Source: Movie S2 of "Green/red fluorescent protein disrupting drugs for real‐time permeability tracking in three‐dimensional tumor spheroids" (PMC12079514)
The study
The authors grow spheroids from cancer cell lines that express fluorescent proteins, add small-molecule enzyme inhibitors, and film them live by automated microscopy to ask whether fluorescence can be used to follow drugs in tumour-like tissue.

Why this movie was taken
It is part of a comparison of three covalent EGFR inhibitors in mature spheroids. It shows one spheroid of Cal33 cells (human head and neck squamous cell carcinoma) expressing eGFP, treated with neratinib. For this experiment the text gives 96-h-old spheroids and 0.03 mg/mL drug. Green is the GFP signal, overlaid on brightfield (grey). Single panel, LionHeart FX widefield microscope, 4x brightfield objective. The printed clock runs from 0:00:00 to 5:00:00 (h:min:s) over 21 frames, about 15 min apart if evenly spaced. Scale bar 1000 µm. The channels and clock fit the caption, but no label in the frames names the drug; afatinib and osimertinib movies have the same format.

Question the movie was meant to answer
Does the GFP signal of the spheroid change during treatment, and if so, when and where within the spheroid?

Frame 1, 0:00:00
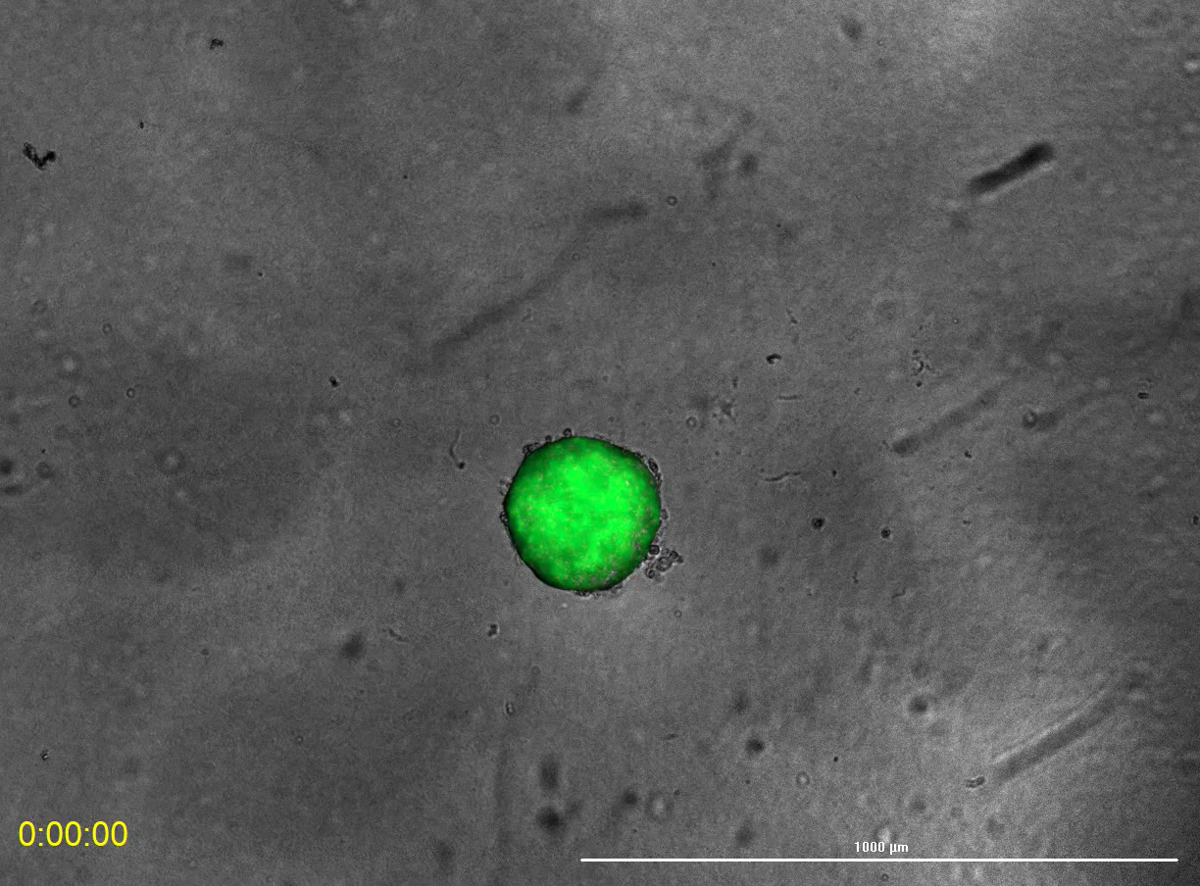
Cal33 squamous carcinoma cells have packed themselves into a single compact ball about 260 µm across, by the scale bar. In such spheroids, cadherin-based junctions generally hold the cells together, and solutes must diffuse inward past and through the outer layers, so outer cells meet a drug first. EGFR signalling normally supports growth and survival in these epithelial cells. Neratinib binds covalently to a cysteine in the kinase domain of EGFR and its HER relatives, blocking that signalling.

Each cell makes eGFP, which stays in the cytosol while the plasma membrane is intact. The signal could fall if cells leak, acidify, stop making protein, or if the drug itself absorbs or quenches the light; timing and position should help separate these.

At the start the spheroid looks intact: its outline is smooth and nearly circular, and eGFP is strong throughout, so most cells appear to be retaining their protein. The brighter middle and dimmer rim probably reflect the greater depth of cells in a widefield view, not a healthier core. Small rounded cells or fragments with little visible eGFP cling to the surface, with one cluster protruding; they are probably shed or dying cells already present before any drug effect.

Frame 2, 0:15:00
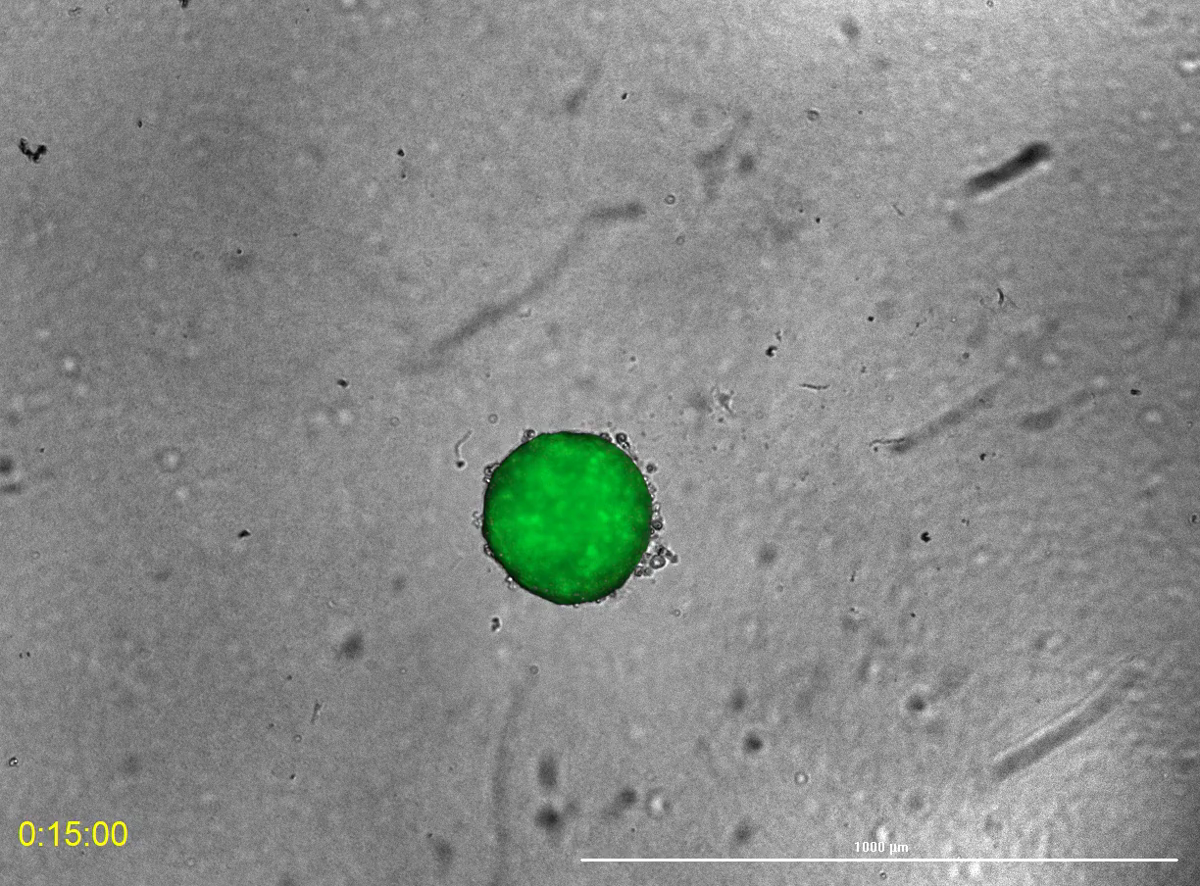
The Cal33 spheroid widens within 15 minutes, and its eGFP looks dimmer mainly because the signal is spread over a larger area. Its diameter rises from about 260 to 287 µm while the middle dims by about a quarter, yet the signal summed over the whole ball changes by only a few percent. Most cells therefore probably still hold their eGFP, although the brightest areas exceed the display range at the start and could hide a modest loss.

The rim becomes nearly as bright as the middle, as expected if the ball flattens and loses depth at its centre. Cells taking up water would also dilute the protein, but division cannot act this fast, and a focus change could contribute. The same study's afatinib and osimertinib spheroids widen by about 20 µm and dim in the same way between their first two frames, so this step is not specific to neratinib. Settling, mixing or warming after drug addition, or imaging, could produce it in all three.

No dim front moves inward, the outline stays smooth and surface cells remain attached, so nothing yet shows a toxic effect.

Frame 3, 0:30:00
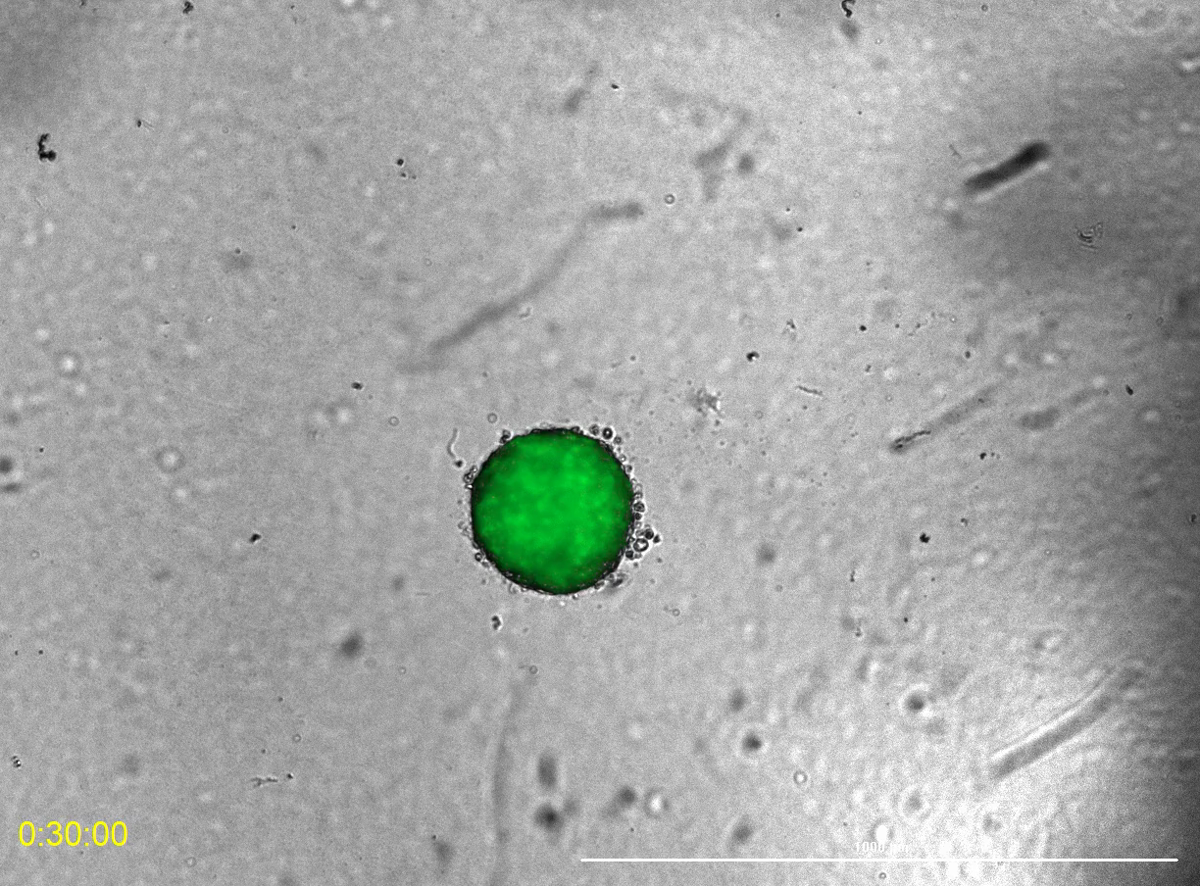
The outermost Cal33 cells begin to lose eGFP, while the core keeps all of its signal. In the outer 20 µm the signal falls by more than a quarter between 15 and 30 minutes, whereas the middle is as bright as before or slightly brighter; the whole ball loses about an eighth of its total. Loss confined to the rim fits something entering from the medium, and it argues against bleaching or a whole-ball fall in protein synthesis, either of which should also dim the core. Leakage from outer cells, acidification or local quenching by drug are all possible.

The spheroid narrows slightly, from about 287 to 280 µm. The cells may be losing some water or rounding the ball up again, but focus could explain much of this.

At the surface, small rounded bodies with little eGFP now form a more continuous beaded fringe. Outer cells, which meet the drug first, are probably rounding, blebbing or loosening, although sharper focus at the edge could also reveal bodies already there. The core remains compact.

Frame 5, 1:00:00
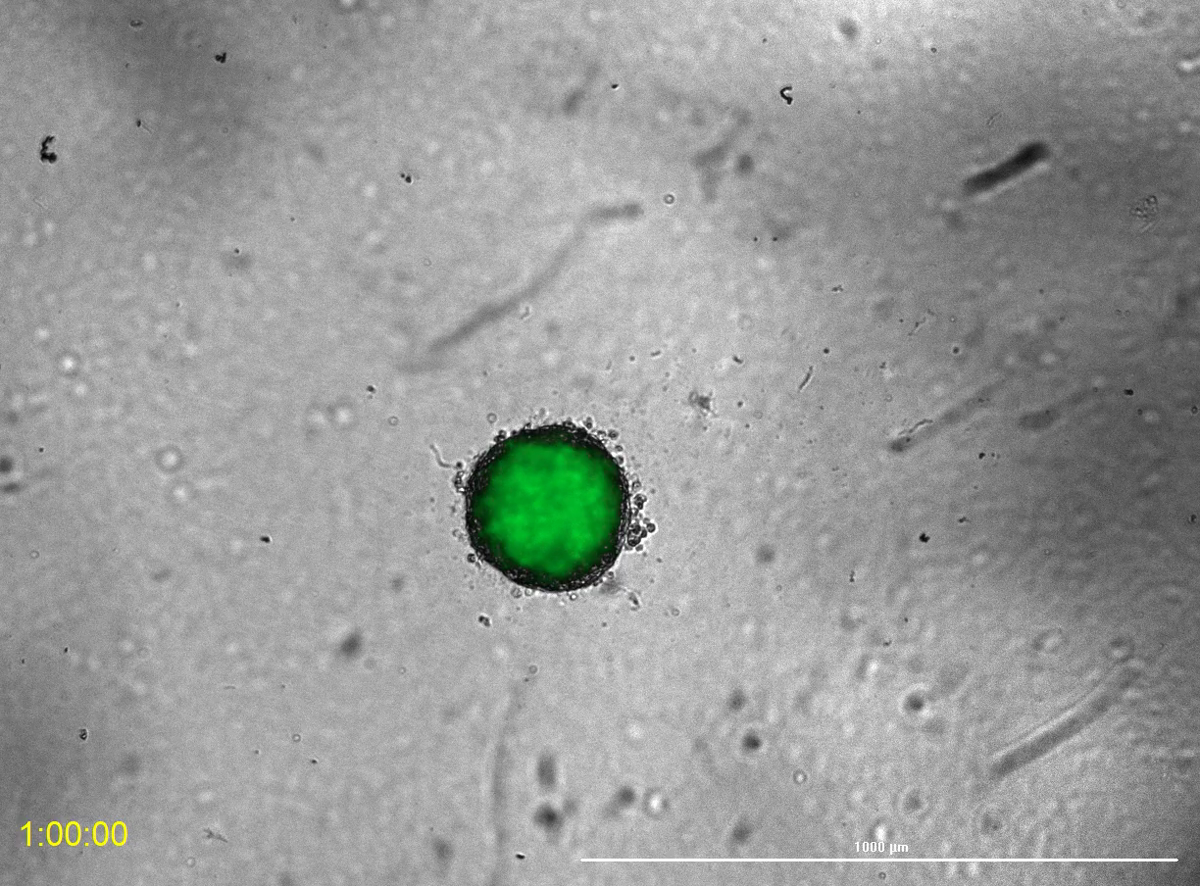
The outer Cal33 cells are now losing most of their eGFP while the core keeps its signal, so the loss proceeds from the surface inward. The dark edge seen at 30 minutes widens by 45 minutes and becomes, by 1 h, a granular shell roughly 20 to 25 µm thick, about one or two cell layers. Total diameter stays near 280 µm, so cells still occupy this dim zone. The core is as bright as at 15 minutes, so bleaching by repeated imaging cannot explain the shell.

The coarse texture and growing fringe of small bodies suggest that outer cells are rounding, blebbing and loosening. Their membranes are probably becoming leaky, letting cytosolic eGFP escape; in other carcinoma cells, GFP loss marks membrane damage rather than early apoptosis [PMC6100089]. Acidification or quenching by accumulated drug could also dim it, and scattering by damaged cells may contribute.

A rim-first pattern fits a drug diffusing inward and bound by the first cells it meets. At about 54 µM, neratinib far exceeds what blocks EGFR, so off-target toxicity is plausible.

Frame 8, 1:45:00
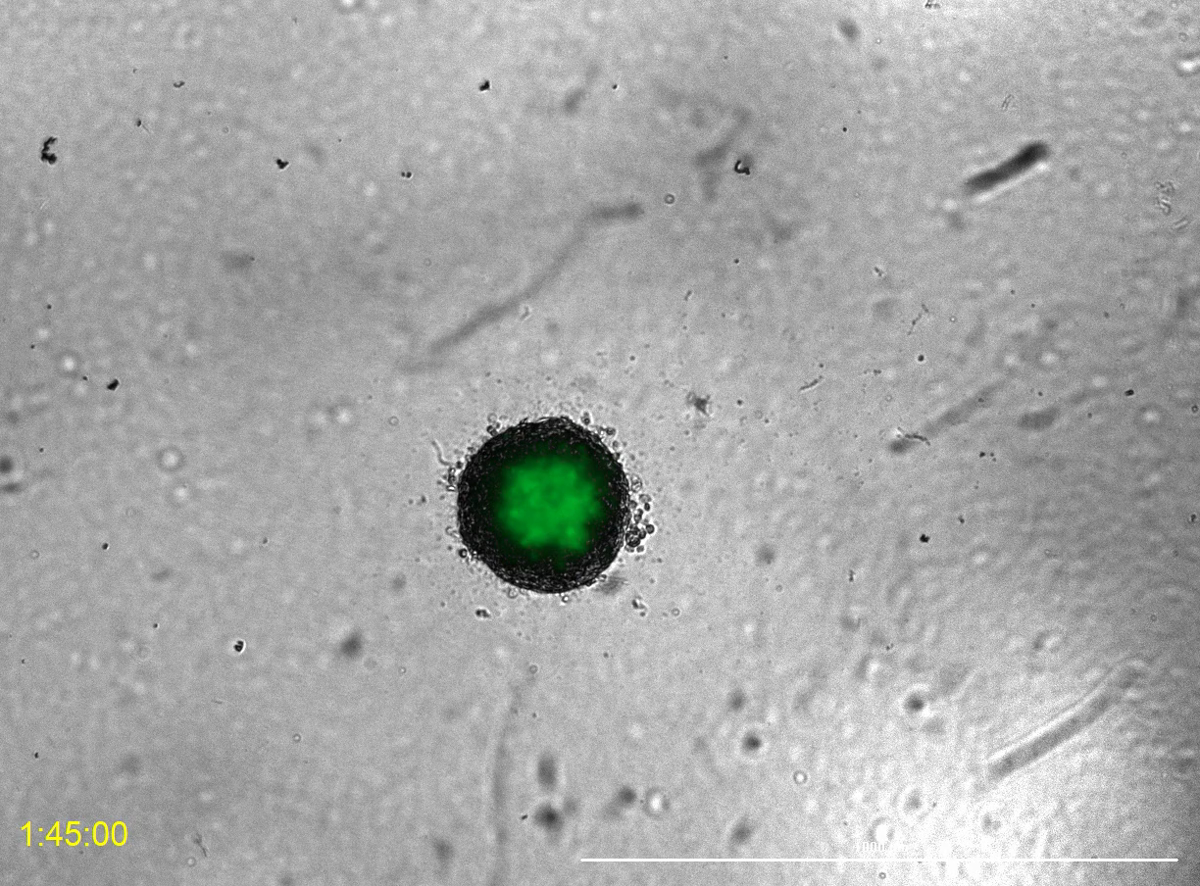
The zone of Cal33 cells losing eGFP is moving deeper into the spheroid: the dim shell widens from about 25 to 65 µm between 1:00 and 1:45, advancing in every frame at close to 1 µm per minute. The bright core shrinks from about 230 to 155 µm across. Its middle also dims by about a fifth, as expected if cells above and below it are losing signal too, since widefield adds up the whole depth.

The affected cells stay in place as a dense, granular shell, while total diameter rises from about 280 to 290 µm. That argues against wholesale shedding and fits damaged cells swelling and leaking eGFP, though quenching remains possible. Fine specks do collect in the medium within about 100 µm of the surface, but not farther away, so outer cells are probably releasing some blebs or fragments. The core's edge is lobed, so neighbouring cells or patches probably fail at different times.

A small molecule diffusing freely should cross 50 µm within minutes. This slower front suggests that outer cells first soak up the drug, through covalent binding or perhaps lysosomal trapping, as happens with other basic drugs [PMC2361369]. A delay between exposure and membrane failure could also contribute.

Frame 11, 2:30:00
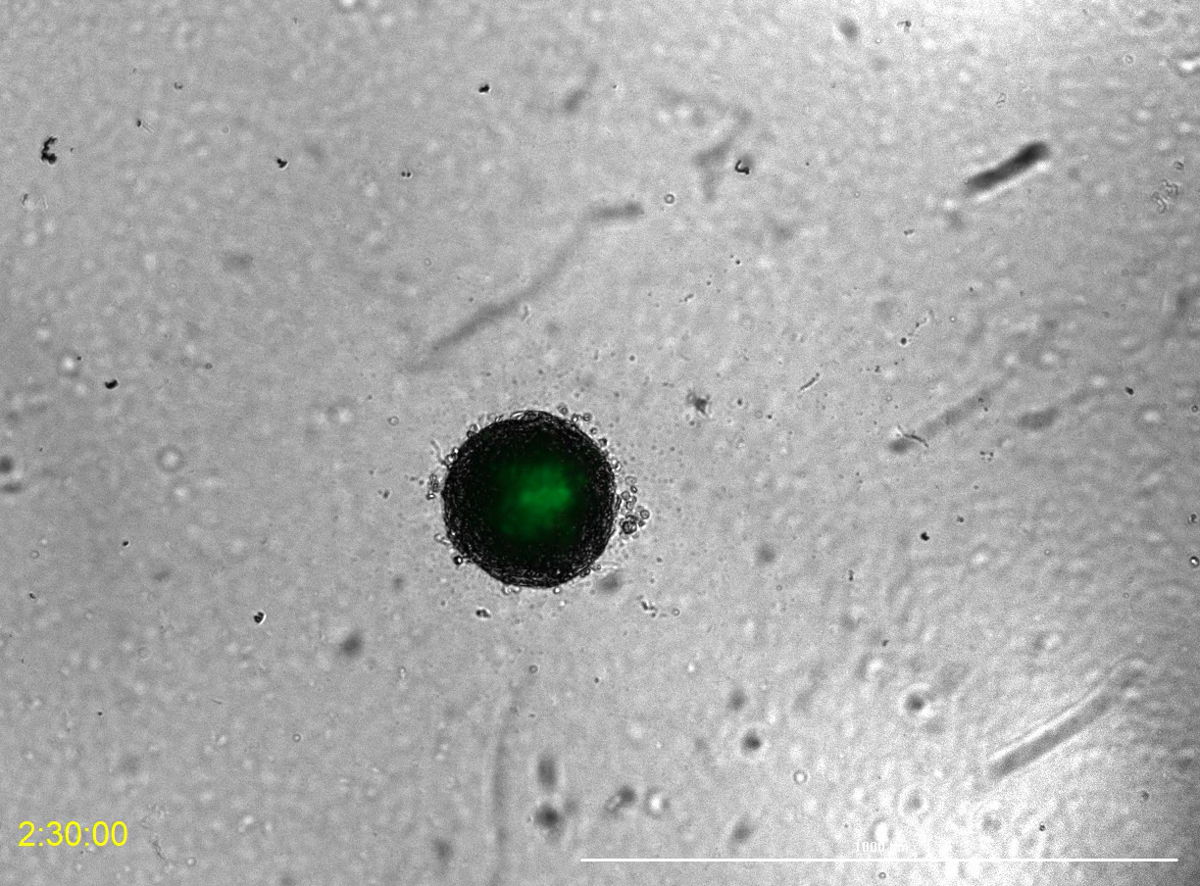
The loss of eGFP now reaches deep into the Cal33 spheroid, leaving only a small group of cells near the middle with clear signal. The core shrinks and dims in every frame: its bright part is now about 95 µm across, compared with about 155 µm at 1:45, and even the middle keeps only about a third of its signal at 15 minutes. A faint halo surrounds it, probably combining cells that have lost only part of their eGFP with blurred light from other depths.

The spheroid's diameter holds near 290 µm, so swelling has levelled off while signal loss continues. Ongoing swelling and dilution therefore cannot explain this loss; leakage through failing membranes still fits, as does quenching by drug. Dim cells remain packed in place, possibly still held by junctions or matrix.

The remnant sits slightly off-centre, toward the clinging cluster, so the loss is uneven. Drug may penetrate less there, or those cells may resist longer; tilting of the slowly drifting spheroid could also contribute.

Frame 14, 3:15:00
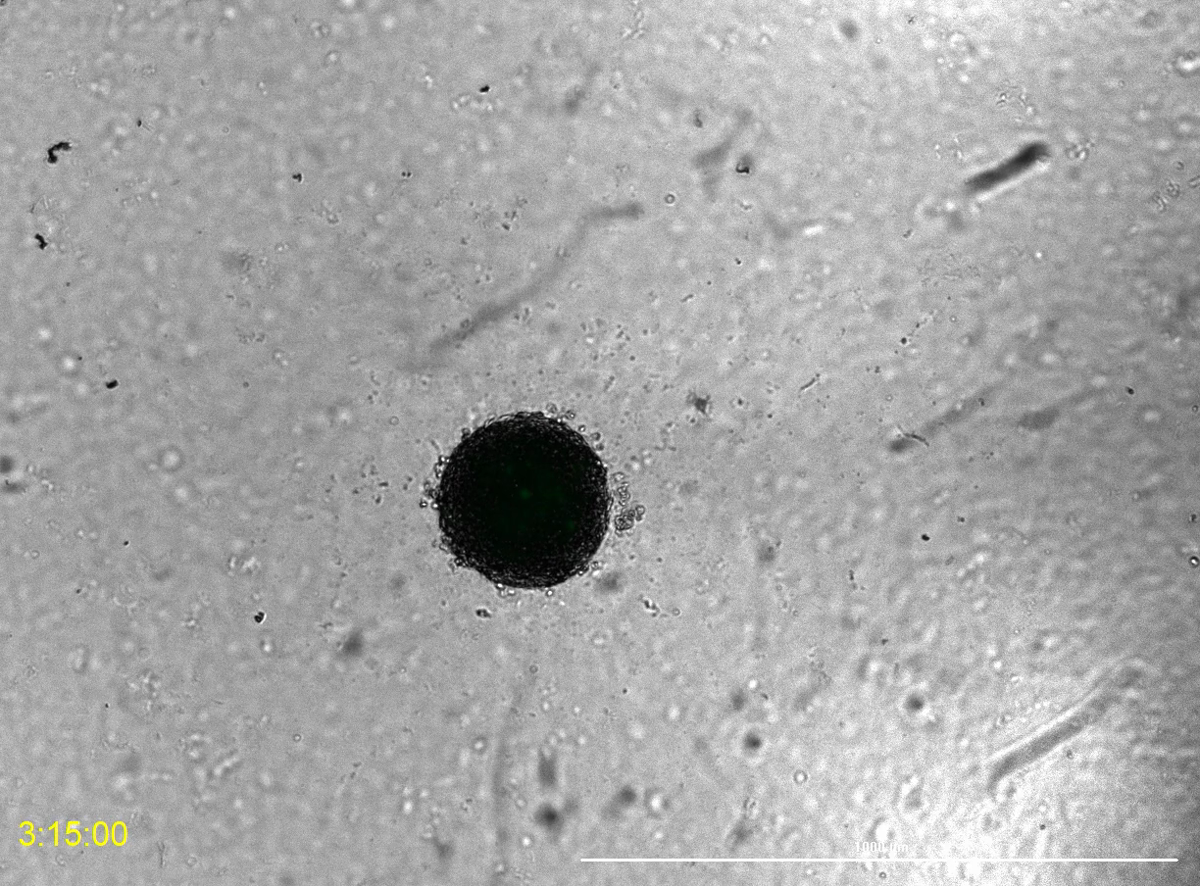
The last Cal33 cells near the middle lose almost all their visible eGFP, so the inward wave of loss has now reached the centre. The remnant fades in place and breaks up: an uneven patch at 2:45, a few scattered spots at 3:00, and by 3:15 one faint, roughly cell-sized spot near the centre with weaker ones elsewhere. Two of these weaker spots lie about 60 and 90 µm from the centre, where most neighbours have already gone dark. Cells are probably failing one by one, some resisting much longer than the cells around them, so position sets the general order but not each cell's fate.

Loss travelled about 80 µm in the past 90 minutes, about as fast as before, with no sign of slowing at depth. That fits drug-absorbing tissue, because each inner layer holds fewer cells to saturate.

The ball stays about 290 µm wide, so eGFP disappears without the tissue falling apart. Leakage still fits, but quenching cannot be excluded. From 2:45 small particles also multiply far out in the medium, not just around the ball as before, which points to a source beyond the spheroid, such as precipitating drug; cell fragments may add to those nearby.

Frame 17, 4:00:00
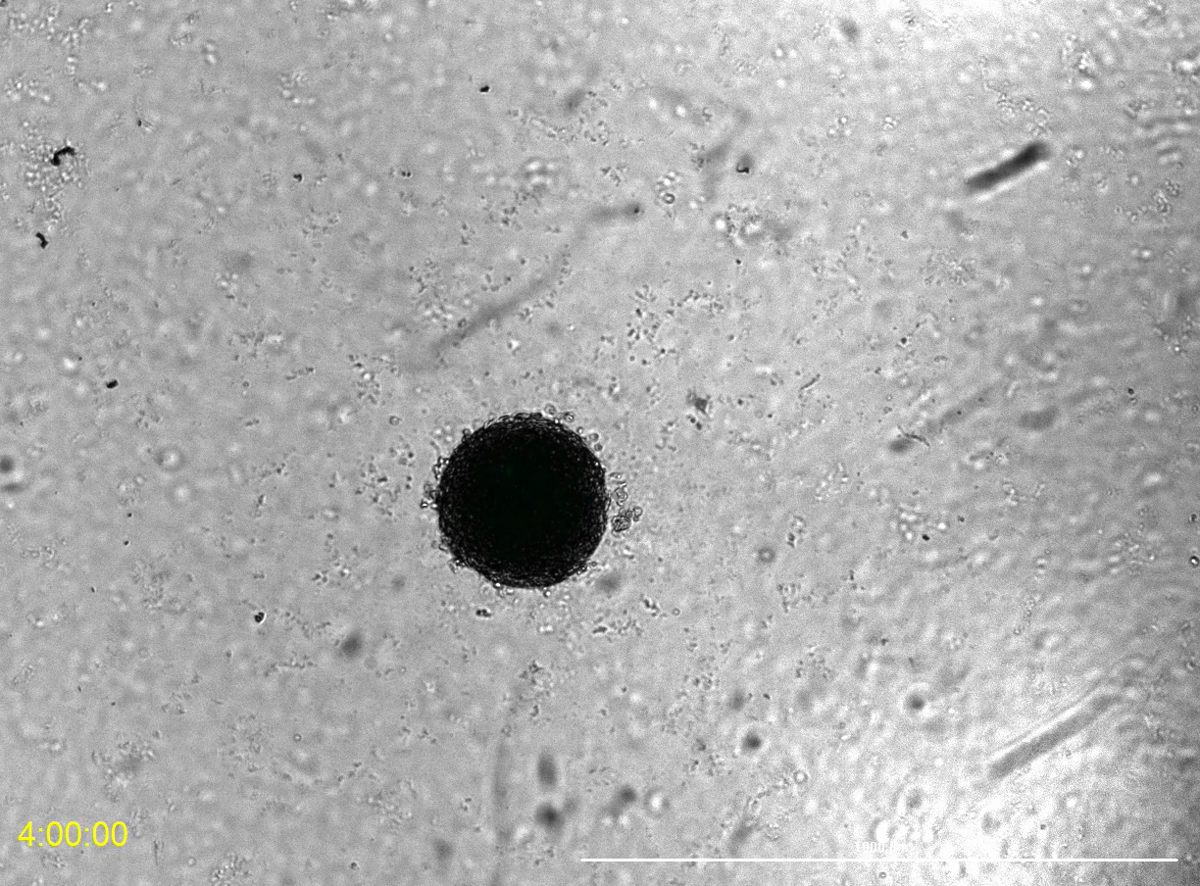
The Cal33 spheroid has now lost practically all visible eGFP. The last central spot is still faintly present at 3:30 and sinks to a bare trace at 3:45, while one cell-sized spot about 90 µm from the centre lasts until 3:45 and is gone by 4:00. The last cells to fail are therefore not all the deepest ones. Apart from a very faint speck or two, nothing remains and nothing recovers, so a brief, reversible dimming is unlikely. Near-total loss fits cytosol leaking from cells with failed membranes, but drug quenching remains possible.

The ball stays about 290 µm wide, and its granular shell and clinging cluster barely change. The cells are probably dead or dying yet still bound together by junctions and matrix.

Particles in the medium multiply sharply and gather in loose clumps, even far from the spheroid. The ball neither shrinks markedly nor frays, and the same study's afatinib and osimertinib wells show no such rise far from the ball, so precipitating drug now looks likelier than cell fragments or ordinary settling debris. Neratinib is poorly soluble in water [PMC9269124] and, as a weak base, less soluble at neutral pH, so the cells may have met less free drug than the nominal 54 µM I cited earlier.

